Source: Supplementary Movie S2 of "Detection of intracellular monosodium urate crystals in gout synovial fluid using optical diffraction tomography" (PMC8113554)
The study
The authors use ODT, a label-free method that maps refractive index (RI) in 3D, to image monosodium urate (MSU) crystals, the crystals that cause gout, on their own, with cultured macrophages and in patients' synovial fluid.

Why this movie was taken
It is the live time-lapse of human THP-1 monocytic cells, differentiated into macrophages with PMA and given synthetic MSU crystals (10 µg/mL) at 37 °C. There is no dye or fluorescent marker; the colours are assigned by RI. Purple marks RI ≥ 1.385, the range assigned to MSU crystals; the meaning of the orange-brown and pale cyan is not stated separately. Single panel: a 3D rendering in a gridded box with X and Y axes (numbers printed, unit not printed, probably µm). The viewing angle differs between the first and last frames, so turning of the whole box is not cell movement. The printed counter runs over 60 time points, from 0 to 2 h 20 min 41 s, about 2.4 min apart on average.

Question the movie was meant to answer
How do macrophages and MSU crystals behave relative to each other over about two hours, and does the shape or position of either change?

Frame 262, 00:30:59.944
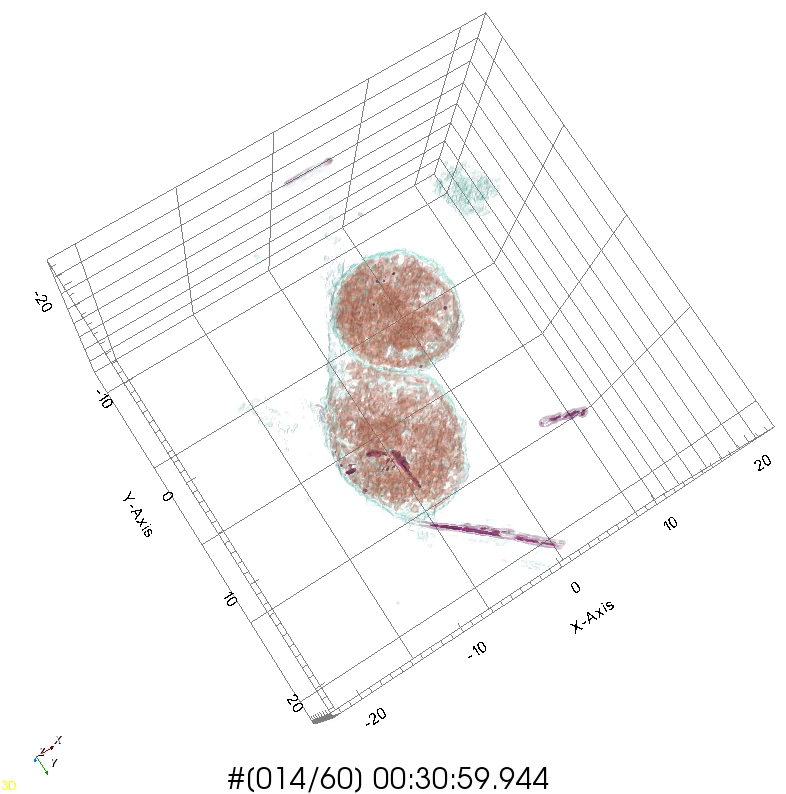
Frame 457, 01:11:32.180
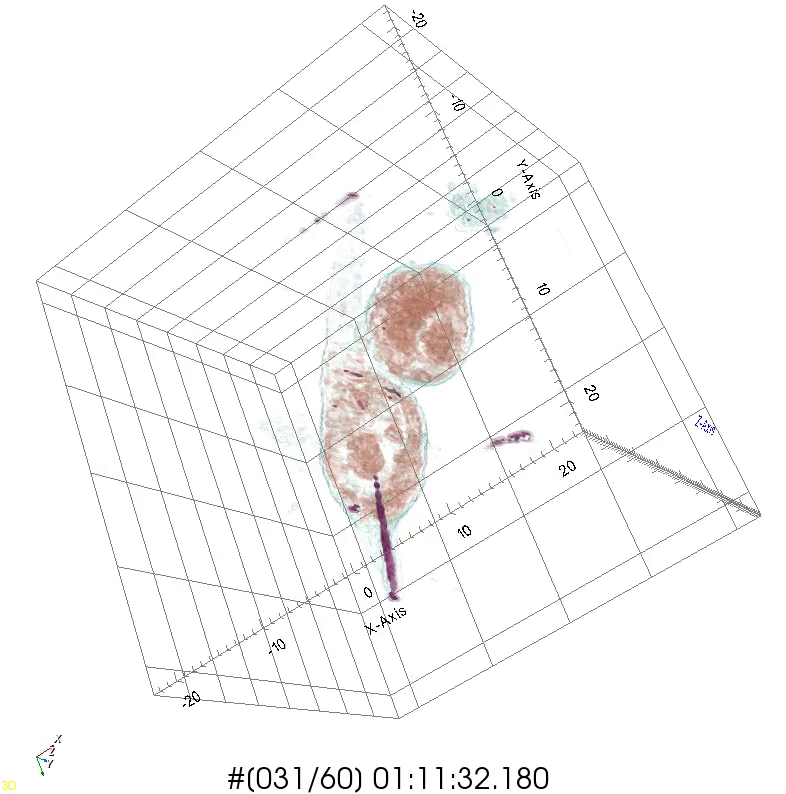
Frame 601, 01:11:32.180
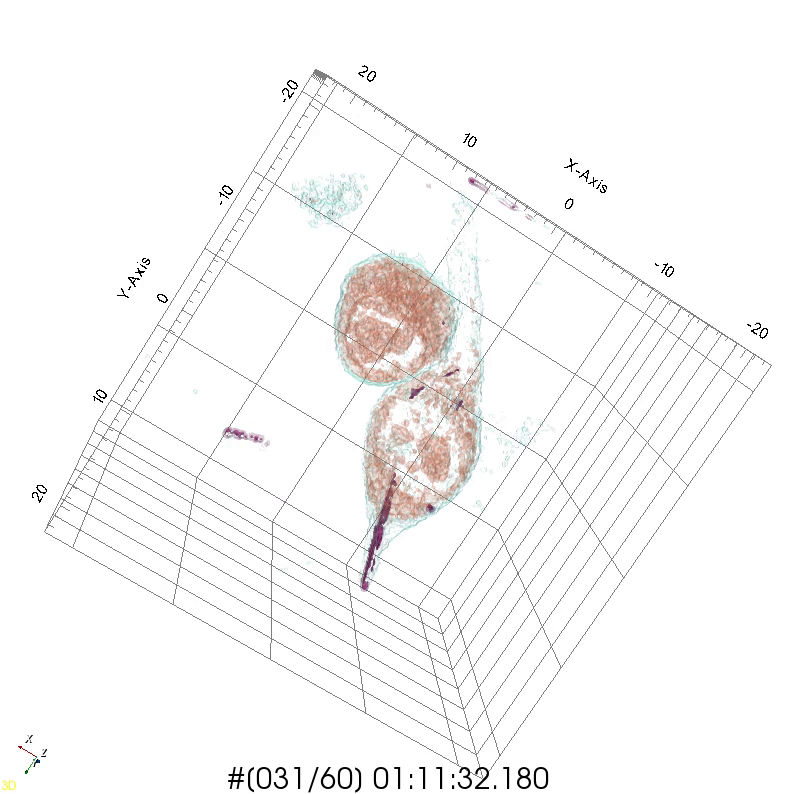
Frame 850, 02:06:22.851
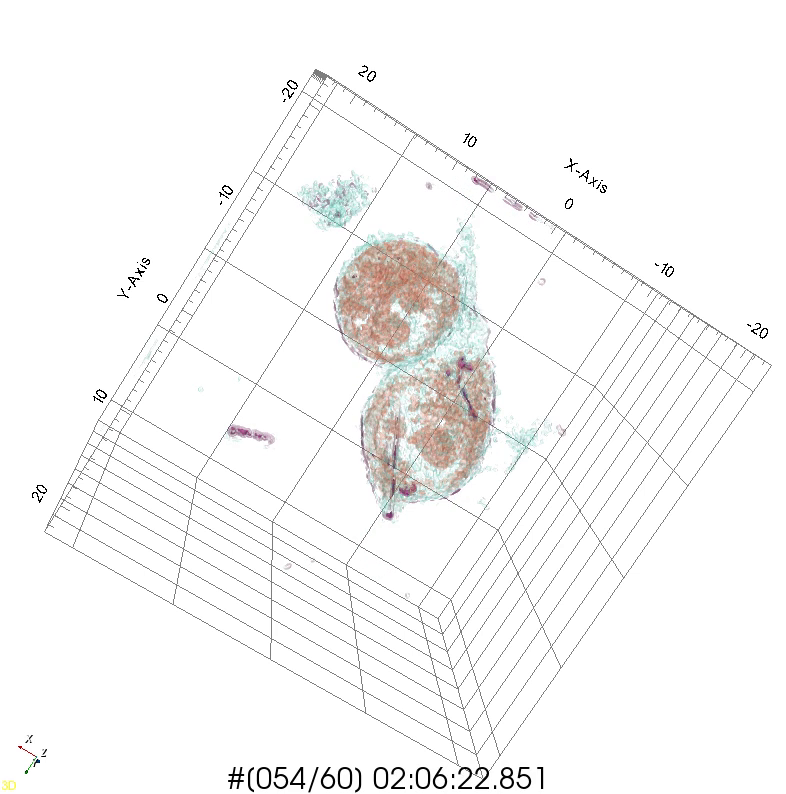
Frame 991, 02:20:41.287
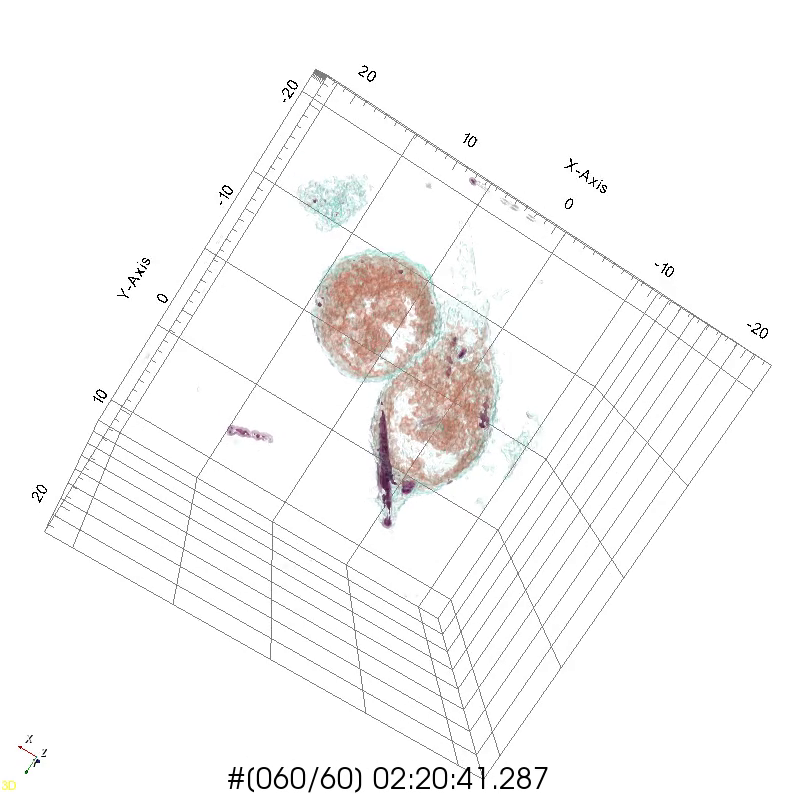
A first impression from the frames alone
Over an hour of tip contact ends in one abrupt axial draw-in of the needle. Seen: the needle, held mainly by its tip for the first hour, slides about 5 µm along its own axis into the cell outline between two consecutive time points. The view, the free crystal and the neighbour stay put. The tapered process shortens at the same time. Established: phagocytic cups advance by actin assembly, and contractility can pull on particles. Inference: the long lag and single fast stroke suggest a threshold event, such as adhesion clutch engagement, cup advance past a critical length, or sudden release of membrane tension, rather than steady zippering. The interrupted acquisition just before may have primed or triggered it.

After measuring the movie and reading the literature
Crystal draw-in is real; its timing is uncertain
In one cell, a macrophage pulled a gout needle about 5 micrometres into itself between two recorded time points, but the needle had already swung round and partly entered one step earlier, when the whole picture jumped as if two recordings had been joined, so an hour of waiting followed by one sudden stroke is not established.

What could not be tested comes first: how much real time passed between counters 030 and 031, and what force moved the needle. The proposed threshold event needs both.

The slide is real, in one cell. From counter 031 to 032 the needle's outer end moves about 50 px, roughly 5 µm, along its own axis, and its inner tip advances by a similar amount. The free crystal, debris and neighbouring cell stay still. The new position lasts for some twenty further time points, though with later single-step wobbles of up to 22 px. The tapered sheath of cell around the needle shortens with it.

The story built on it does not hold. For counters 001-030 the needle touches the cell with one end and pivots only slightly. At 031, before the reported stroke, it has already swung by about 55 degrees, lies partly inside the cell and is sheathed nearly to its far end. Frames 419 and 421 show this in one unchanged camera view. The larger event is one step earlier.

That step is suspect. The free crystal, which otherwise moves 1.5 px per step (median) and never more than 6.5, jumps 24 px, and the neighbour and debris shift with it. In S5, a RAW264.7 experiment with the same sixty-point format, crystal position and cell appearance also change at 030/031. Two thirty-point recordings joined together would explain this, but it is inference. Against it, S5's edge block and lower cell show no rigid jump, the counter is even, and Fig. 2d gives 20 min per panel.

A single-step stroke is seen in 1 of 2 engaged crystals. The other, in S5, is drawn in over about six steps, up to 3 µm at a time. Under-sampled ordinary draw-in, perhaps encouraged by handling, is the simplest reading. No actin, myosin or tension was measured.

The paper already describes contact with the crystal's pointed edge and active engulfment, and Fig. 2d pictures the rotation and deeper entry. The nearest paper I opened shows macrophages gripping nanowires by the tip, pulling them in and stalling. Filopodial pulling is described for asbestos, and delay by reorientation before normal-speed entry for filamentous bacteria. What is left is one urate needle in one THP-1 macrophage, an example of a known kind, and a caution that the movie's midpoint should not be read as continuous time.

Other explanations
These concern how the draw-in happened; 2 and 3 can both be true.
1. Threshold event after an hour's lag: about 10%. For: 5 µm in one step, then plateau. Against: rotation and partial entry came before it, across the jump; 0 of 1 other crystals showed a single stroke; no cytoskeletal or tension readout.
2. Smooth draw-in, under-sampled: about 60%. For: S5 moves about 2-3 µm per step over several steps; 5 µm per 143 s is about 2 µm/min. Against: S2 has one large step and then stops.
3. Triggered by handling or refocusing at the break: about 20%. For: deep engagement follows 030 in 2 of 2 movies. Against: no uninterrupted control; a break is itself inferred.
4. Rendering artefact of pale tomogram 032: under 5%. Position persists over 20 points and the inner tip moves too.
5. Camera or stage shift at 031-032: under 2%. Landmarks stay put.
6. A different needle at 031: about 5%. Projected lengths are 137 and 123 px and no other needle is left outside; identity was not tracked across the jump.

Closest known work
Nearest: PMC12998087 (opened, passages): time-lapse at 1/min of rat alveolar macrophages gripping a silver nanowire by its tip, pulling it in and stalling when it spans the cell. Same: end-on pull of a fibre, then stall. Left as new: only that this is a urate needle in a THP-1 macrophage, with a larger rotation before entry (n=1).
PMC8113554 (opened, source): same event at 20 min spacing; no rate or stroke.
PMC6549298 (opened, passages): live asbestos uptake by RAW264.7 every 5 min; describes capture and pulling by filopodia. Differs: fluorescence, no axial rate.
PMC11410268 (opened, passages): cites work that filamentous bacteria are taken up from the pole and that Legionella filaments are delayed by reorientation, then enter at the speed of rods. The cited PMC3871431 could not be opened.
PMC7948798 (opened, passages): rapid 2-3 min FcγR cups, slow 10-25 min CR3 sinking; red cells, not needles.

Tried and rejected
Box lines compared across 419/421 to exclude a camera change (none). The automatic needle fit breaks up in pale tomograms, so its lengths after 031 were dropped; the outer end was re-measured, where the x value at frame 605 is skewed by a broad bottom edge, so its 'perpendicular 7 px' is not relied on. The S5 tip tracker in a check was clipped by its window and replaced by a check, whose 032 point rests on only 4 px. A rigid field jump in S5 was looked for and not found. Debris could not be tracked automatically in the first view (no pixels), so its shift at 030/031 is by eye. Colour counts fluctuate too much to mark a break.

